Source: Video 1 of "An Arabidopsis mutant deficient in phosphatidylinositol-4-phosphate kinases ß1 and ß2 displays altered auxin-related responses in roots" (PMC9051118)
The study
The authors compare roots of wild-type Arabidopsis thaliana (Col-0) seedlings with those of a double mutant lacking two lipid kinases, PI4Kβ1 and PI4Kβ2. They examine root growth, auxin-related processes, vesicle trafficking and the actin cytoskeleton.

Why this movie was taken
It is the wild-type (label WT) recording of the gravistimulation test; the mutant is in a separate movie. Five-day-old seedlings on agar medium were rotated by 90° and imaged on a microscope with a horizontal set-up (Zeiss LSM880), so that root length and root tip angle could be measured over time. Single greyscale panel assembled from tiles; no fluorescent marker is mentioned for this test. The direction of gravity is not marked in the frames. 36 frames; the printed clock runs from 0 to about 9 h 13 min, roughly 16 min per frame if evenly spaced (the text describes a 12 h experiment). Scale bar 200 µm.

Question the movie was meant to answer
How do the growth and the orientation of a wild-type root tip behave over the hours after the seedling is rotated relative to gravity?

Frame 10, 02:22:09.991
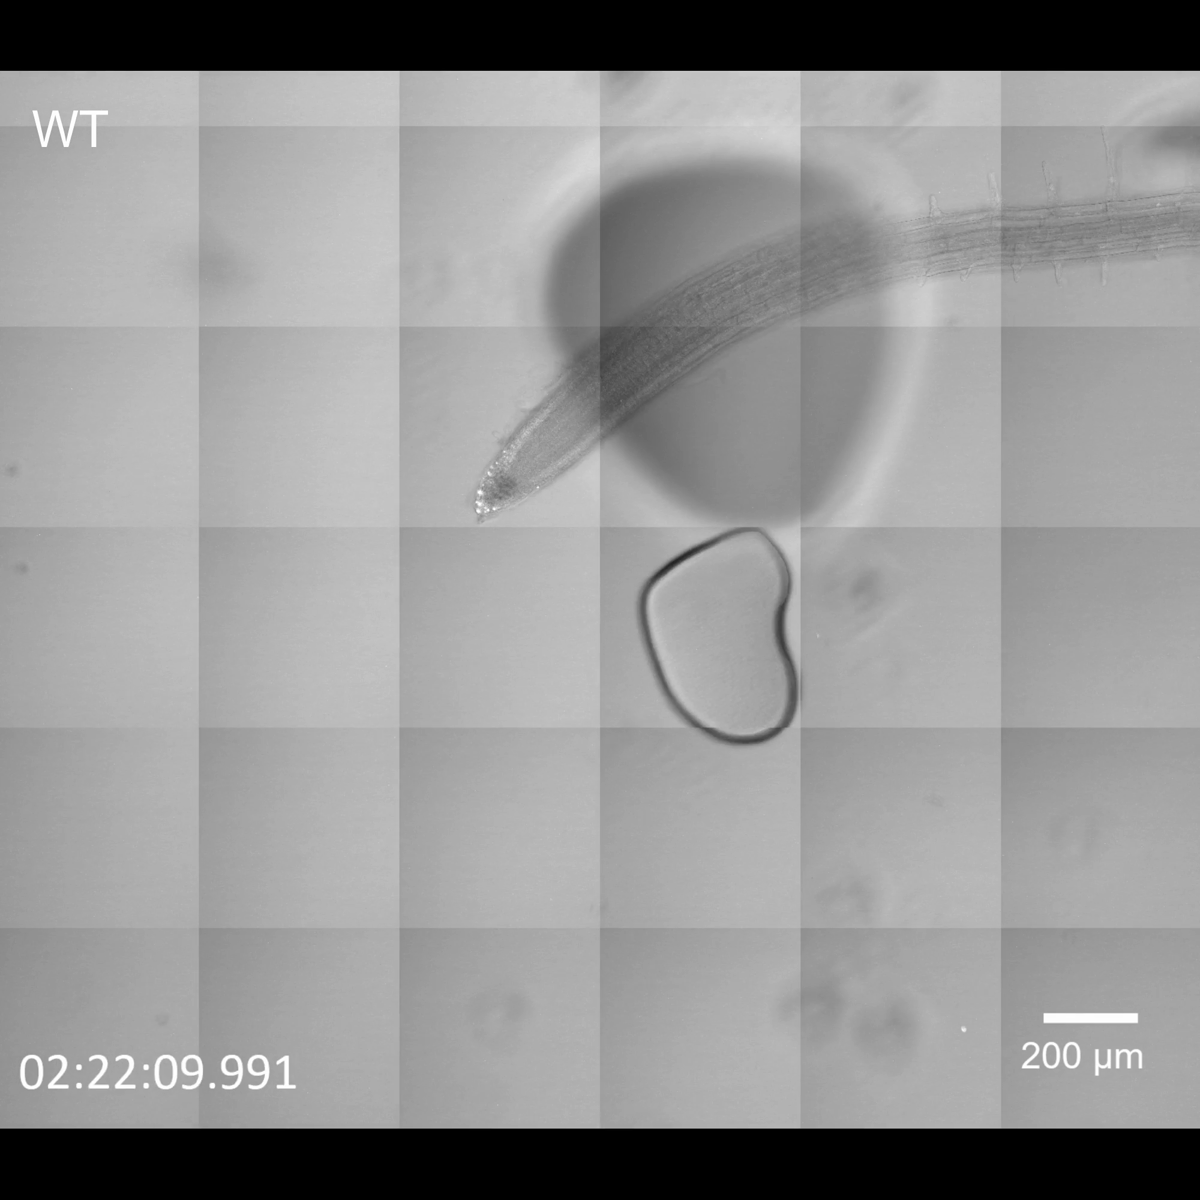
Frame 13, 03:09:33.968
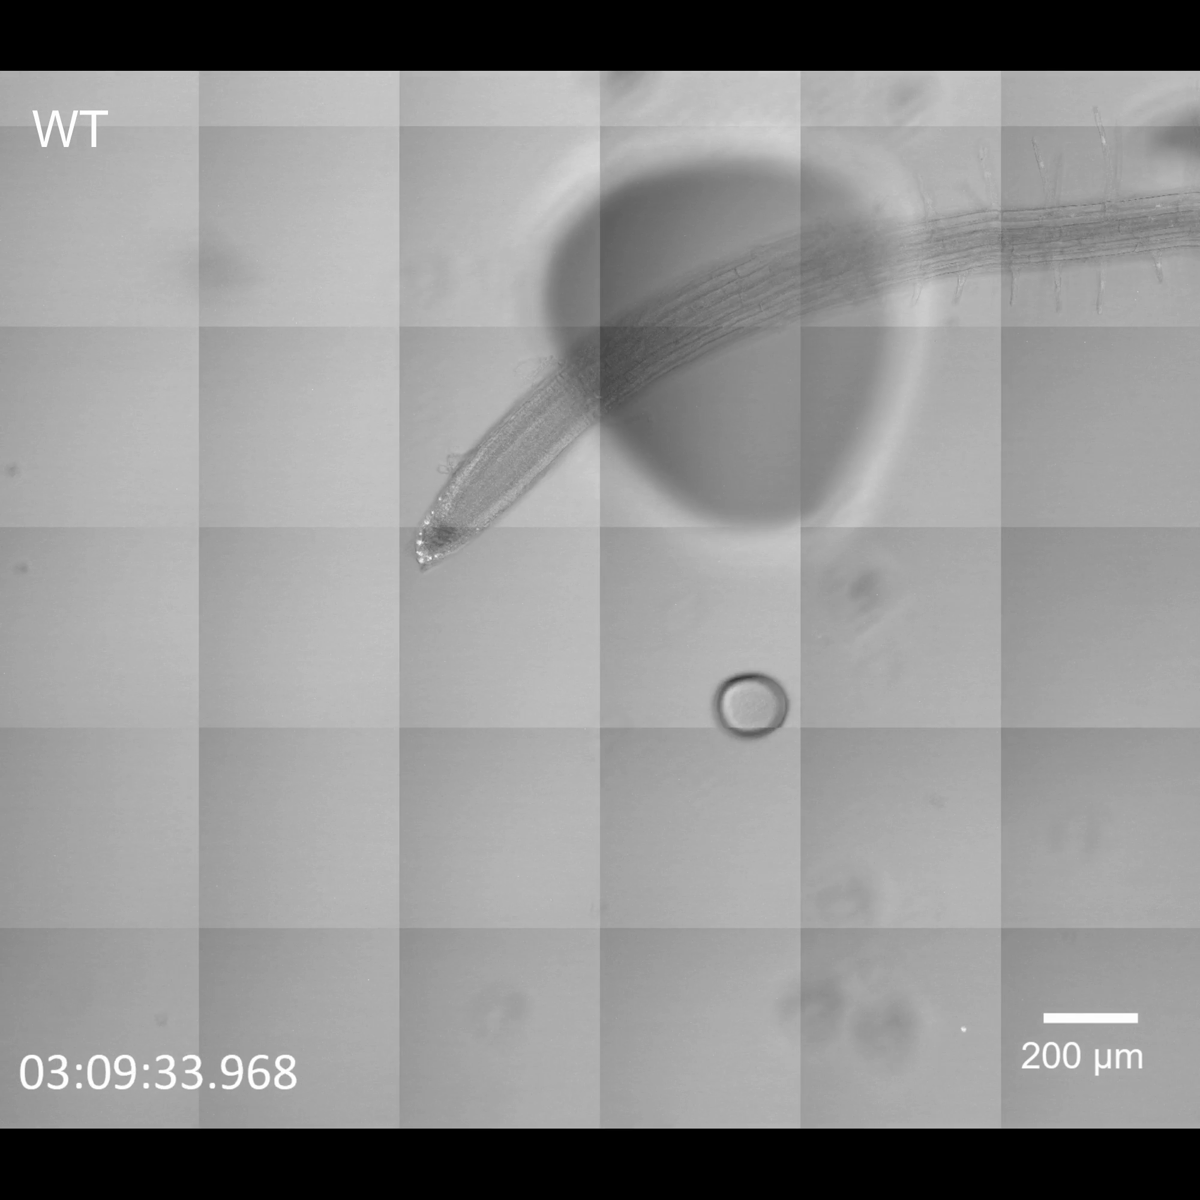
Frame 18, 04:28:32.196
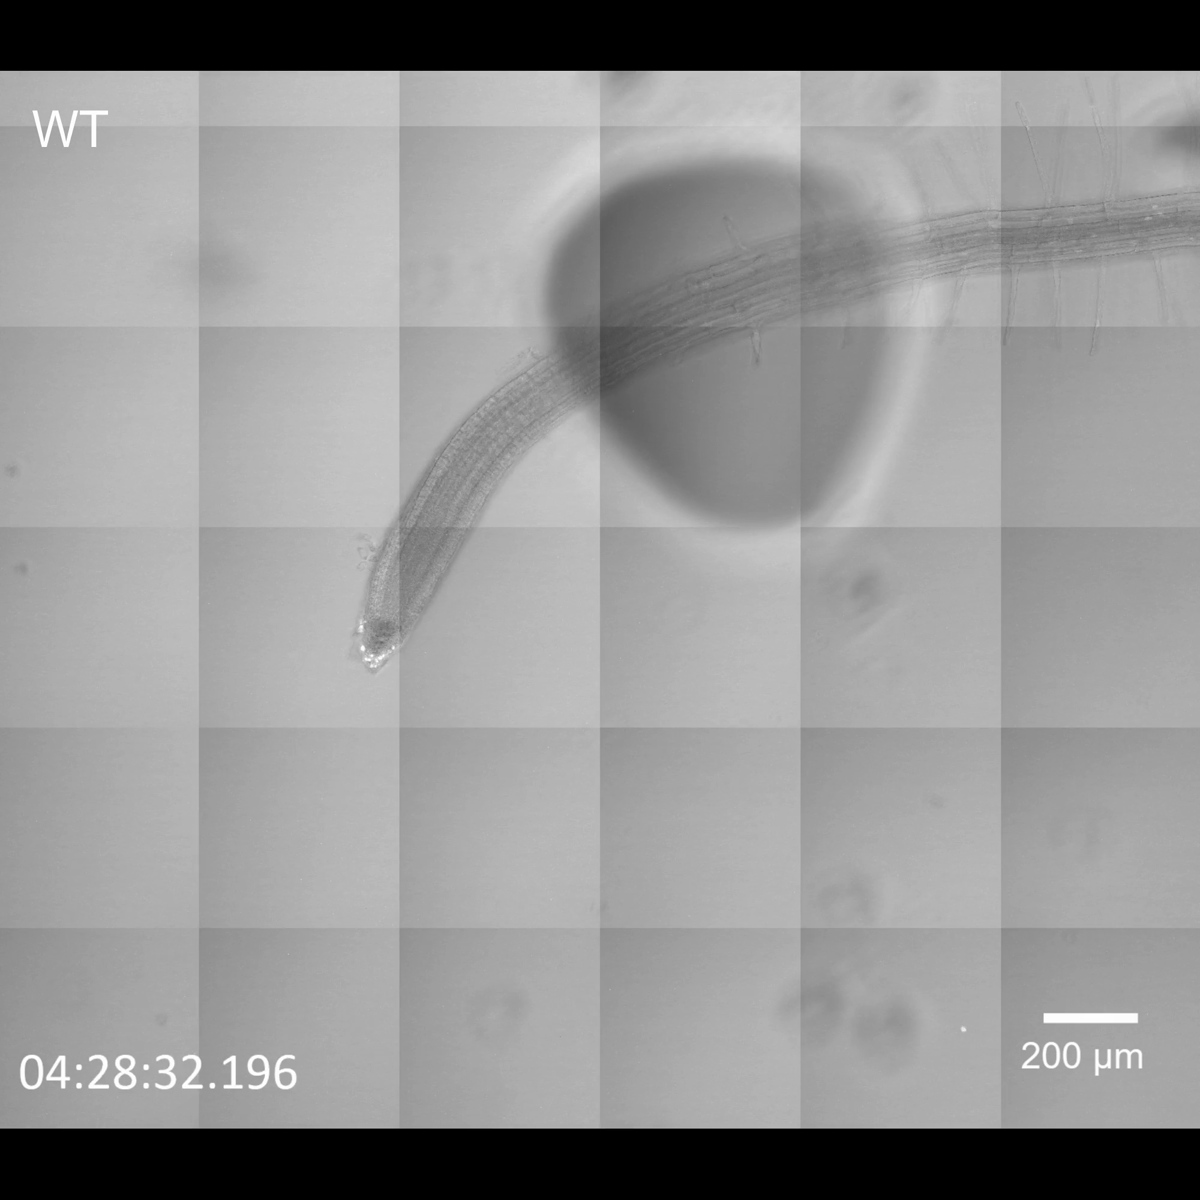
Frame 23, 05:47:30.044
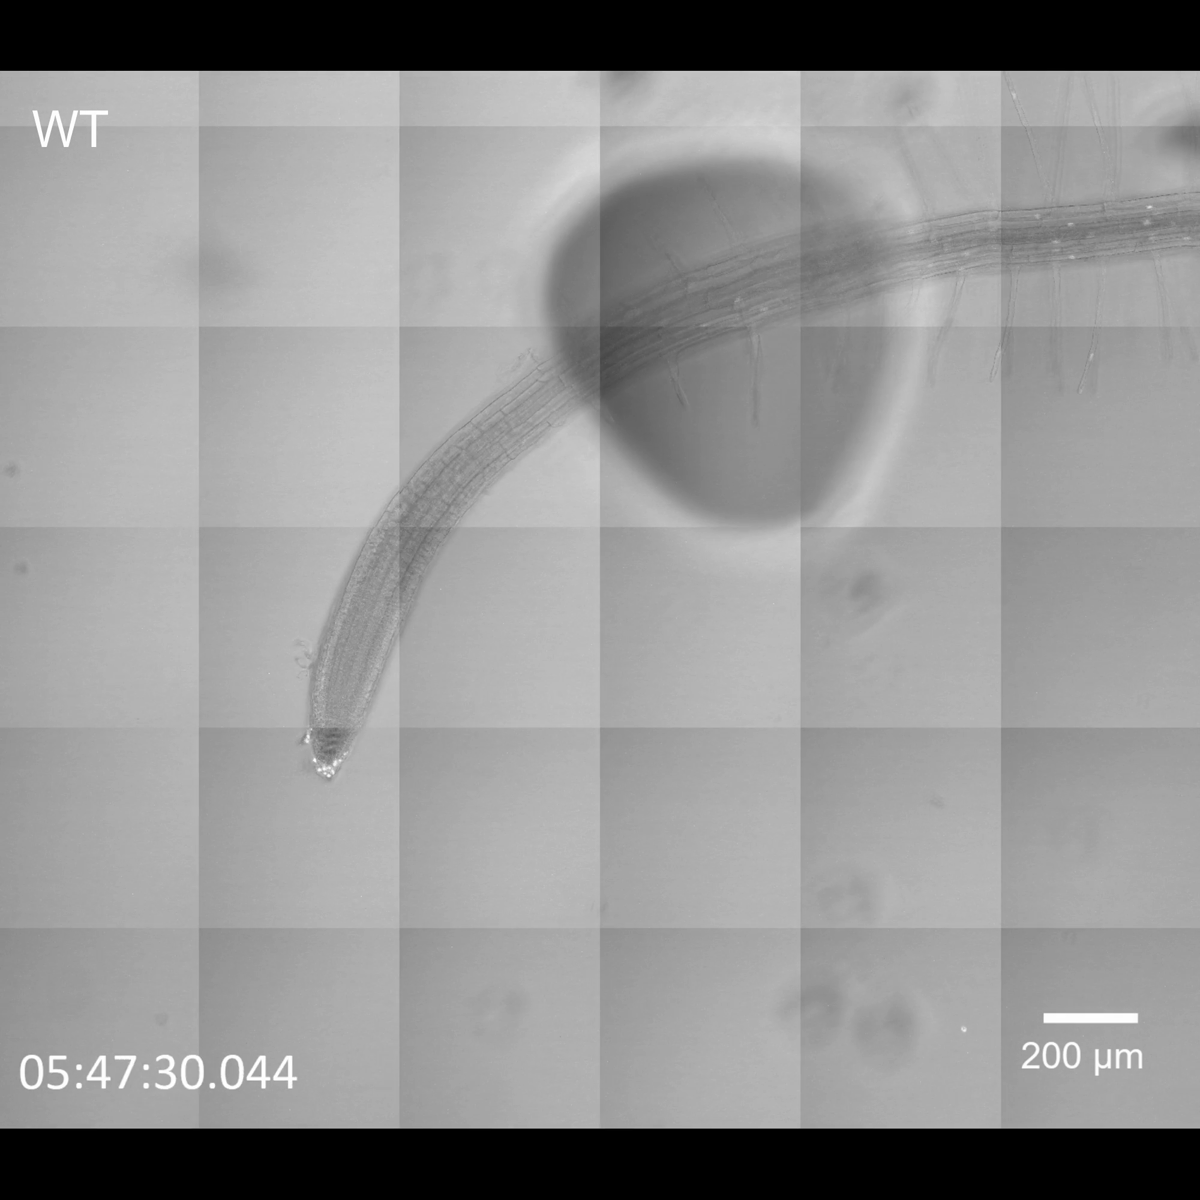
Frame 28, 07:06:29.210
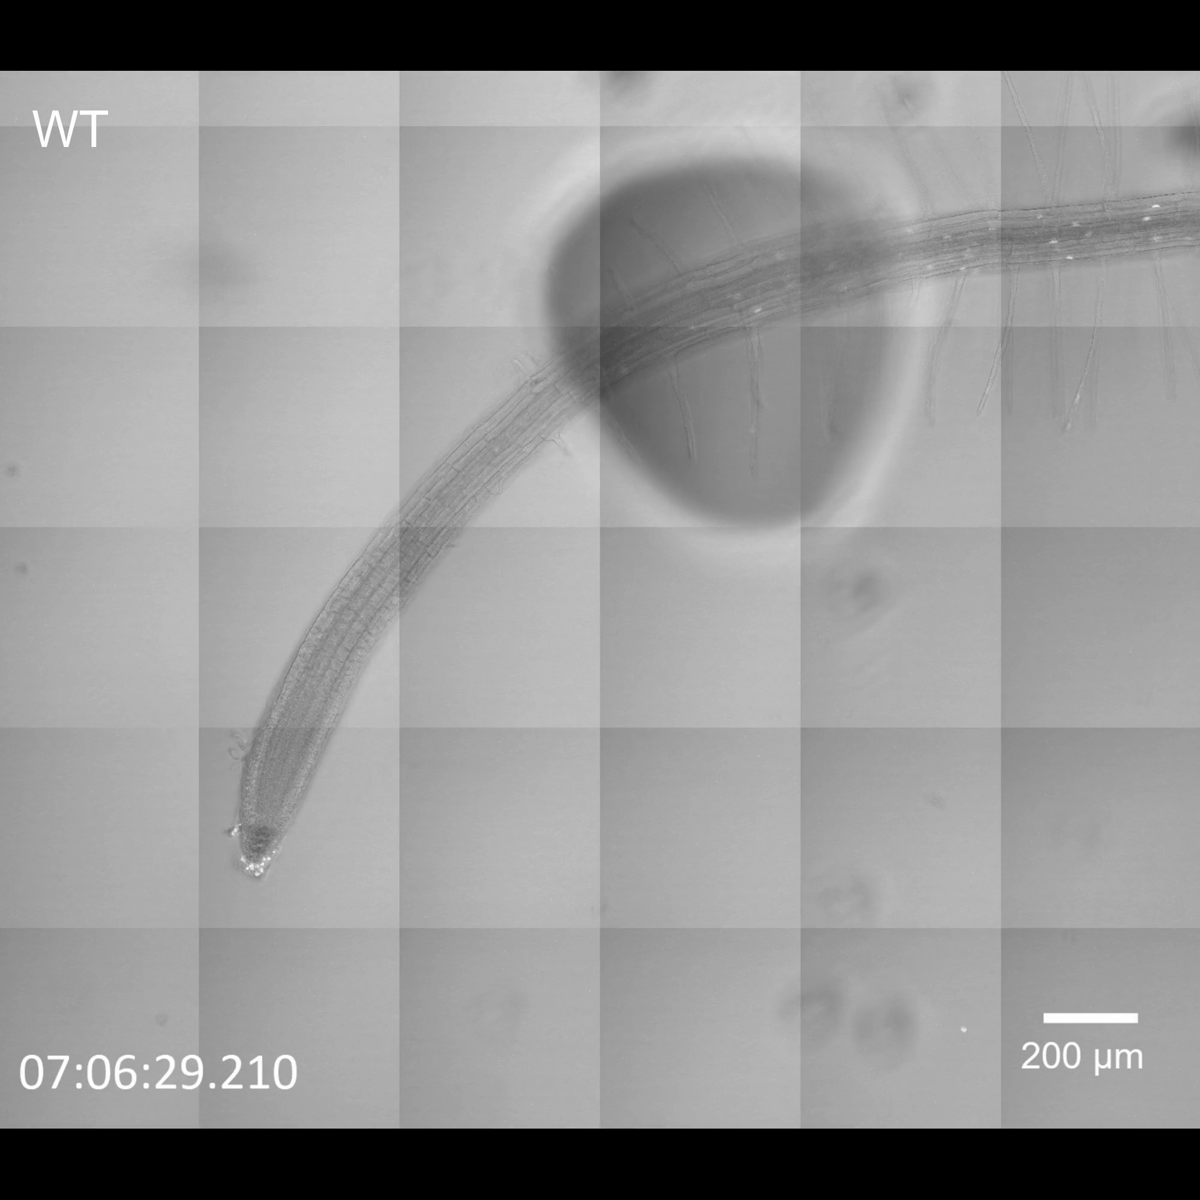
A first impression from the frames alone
The older bend opens while the younger tissue ahead is still bending. Frames: growing tissue at the base of the arc shifts about 20 µm toward its convex side by 3 h 10 and about 50 µm more by 4 h 28, while the mature root stays still and the tip steepens. The apex therefore travels at a shallower angle than its own axis. Inference: opposite growth differences coexist a few hundred micrometres apart in one organ, with the upper flank faster near the tip and the lower flank faster farther back. Lower-flank cells could catch up before maturing, or the organ could straighten itself using curvature sensing. In maize roots such straightening is inhibited by actin disruption (PMC7010715), which matters for a study that examines actin in a trafficking mutant.

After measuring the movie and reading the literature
Bent root swings outward mainly by being pushed
In one wild-type Arabidopsis root turned sideways, the bent front part is carried outward mostly because tissue behind it elongates; a modest real straightening of tissue that had already bent appears later, while tissue farther back is still bending downward.

This rests on one wild-type root. Not tested: a second wild-type root, cell lengths on the two flanks, and contact with agar or film. The cause of any straightening is therefore open.

The first reader saw the bent part of a turned root shift to its convex side while the tip steepened, and inferred that the older bend was being opened by its lower flank. The shift is real: midlines sweep outward between about frames 11 and 19, tracked tissue moves likewise, and mature tissue is still. The tip travels clearly shallower than its axis only from about frame 23 (71 against 55 degrees); at frames 16-20 one estimate finds no difference.

The shift alone does not show opening. Tissue behind the bend elongates in a shallow direction and carries the bent piece along. In frames 11-18 this push gives 80-86 µm/h outward at 250 µm behind the tip and about 40 at 600 µm, where rotation adds nothing measurable but is uncertain by 7-10 µm/h. A small early opening at the rear remains possible. Three tracked segments lose about 3 to 9 degrees, but only 6 of 8 and 5 of 8 frames agree by two estimates and the midline shows a gain. Old tissue in the mutant drifts by up to 2.9 degrees as well.

A clearer event comes later. From about frame 18, tissue that lay 500-700 µm behind the tip loses turning: -13.5 degrees from normal velocities, -6.9 from flank difference, -8.6 on the midline. Starting at frame 22, 3 of 3 elements between 500 and 800 µm lose turning by all measures; one element from frame 18 (700-800 µm) is inconsistent. In frames 23-30 the tip side turns back relative to the rear in 8 of 8 and 7 of 8 frames. The rear, 850-1150 µm back, is then still steepening. Bending and unbending therefore coexist within a millimetre, with the bending at the rear, the reverse of the order proposed.

The likeliest cause, by inference, is known straightening during gravitropism. The nearest paper opened, PMC10773994, already models a curvature-correcting term in the Arabidopsis root's growth zone. Elastic reaction to the medium or an oscillation could also explain it. The mutant shows no late unbending (0 of 1), but its tissue hardly leaves the bend, so nothing follows about the kinases. The source paper reports only length and tip angle (Fig. 2; Fig. S5; text).

Verdict: shift confirmed, mostly transport; a modest, probably ordinary straightening follows later in this one root.

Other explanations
1. The reader's early rear opening by growth (about 25%). For: tracked segments fall from 29.5 to 26.8 deg (frames 15-17) and 22.5 to 19.3 (15-19), and a segment at s=378-533 µm falls from 29 to 20.4 in frames 1-11; the element starting 900-1050 µm back loses 6.7/3.9 deg from frame 10 to 22. Against: frames 11-18, 900-1150 µm relative to mature tissue, only -1.6±0.7 deg/h (6 of 8) and -1.1±1.1 (5 of 8); the midline shows a gain, -2.4 to +1.8; old mutant tissue drifts by up to 2.9 deg without such growth.
2. Push alone for everything (about 20%). For: explains most of the early sweep. Against: loss of turning in material elements after frame 18.
3. Passive bending against agar or film (about 25% as a contributor). For: the rear counter-rotation accompanies the fastest tip rotation and reverses when it slows; mutant rear drift. Against: the late unbending lies in extending tissue (strain about 0.1-0.35 per h) and lasts hours after the bubble is gone. Shape alone cannot decide.
4. Oscillating differential growth (about 20%). Only one alternation seen.
5. Drift, seams or midline error for the late event (about 5-10%); roll of the root about its axis is not excluded.

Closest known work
Nearest, opened: PMC10773994 (passages). Arabidopsis roots tilted horizontally, curvature and dκ/dt kymographs, a curvature-correcting (proprioceptive) term in the growth zone, damped-oscillator behaviour, "passive orientation drift". Same organ, stimulus and straightening term. Differs: growth zone inferred from curvature change, not tracked tissue; it says most curvature is frozen and the final shape closely matches the tip's trajectory. Left as new: only the order of zones in one root.
PMC7010715 (opened): maize roots straighten on a clinostat, inhibited by LatB and brassinolide; whole-root angle, gravity signal withdrawn.
PMC11706685 (opened): straightening defect of Arabidopsis myosin xif xik and actin8 reviewed; end-point posture only.
PMC12604630 (opened): upper and lower flank growth rates with LatB; no reversal in the passages read.
PMC10352312 (abstract only): bending and its prevention act simultaneously near the inflorescence stem tip.
PMC10671601 (abstract only): patch tracking of root elongation.

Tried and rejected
Outward displacement as proof of opening: rejected, since push accounts for most of it. Midline curvature kymograph alone: banded by root hairs and the blurred drop, used as a third check. Backward tracking with a simple motion guess and base-to-tip propagation lost fast tissue; a growth-profile prior gave 71-97% coverage. First integration crashed, redone. Not run: flank cell lengths, further roots, contact control. Corrected on checking: distances quoted for a check, the statement that no mutant segment lost steepness, and the omission of tracked segments that favour an early rear opening.

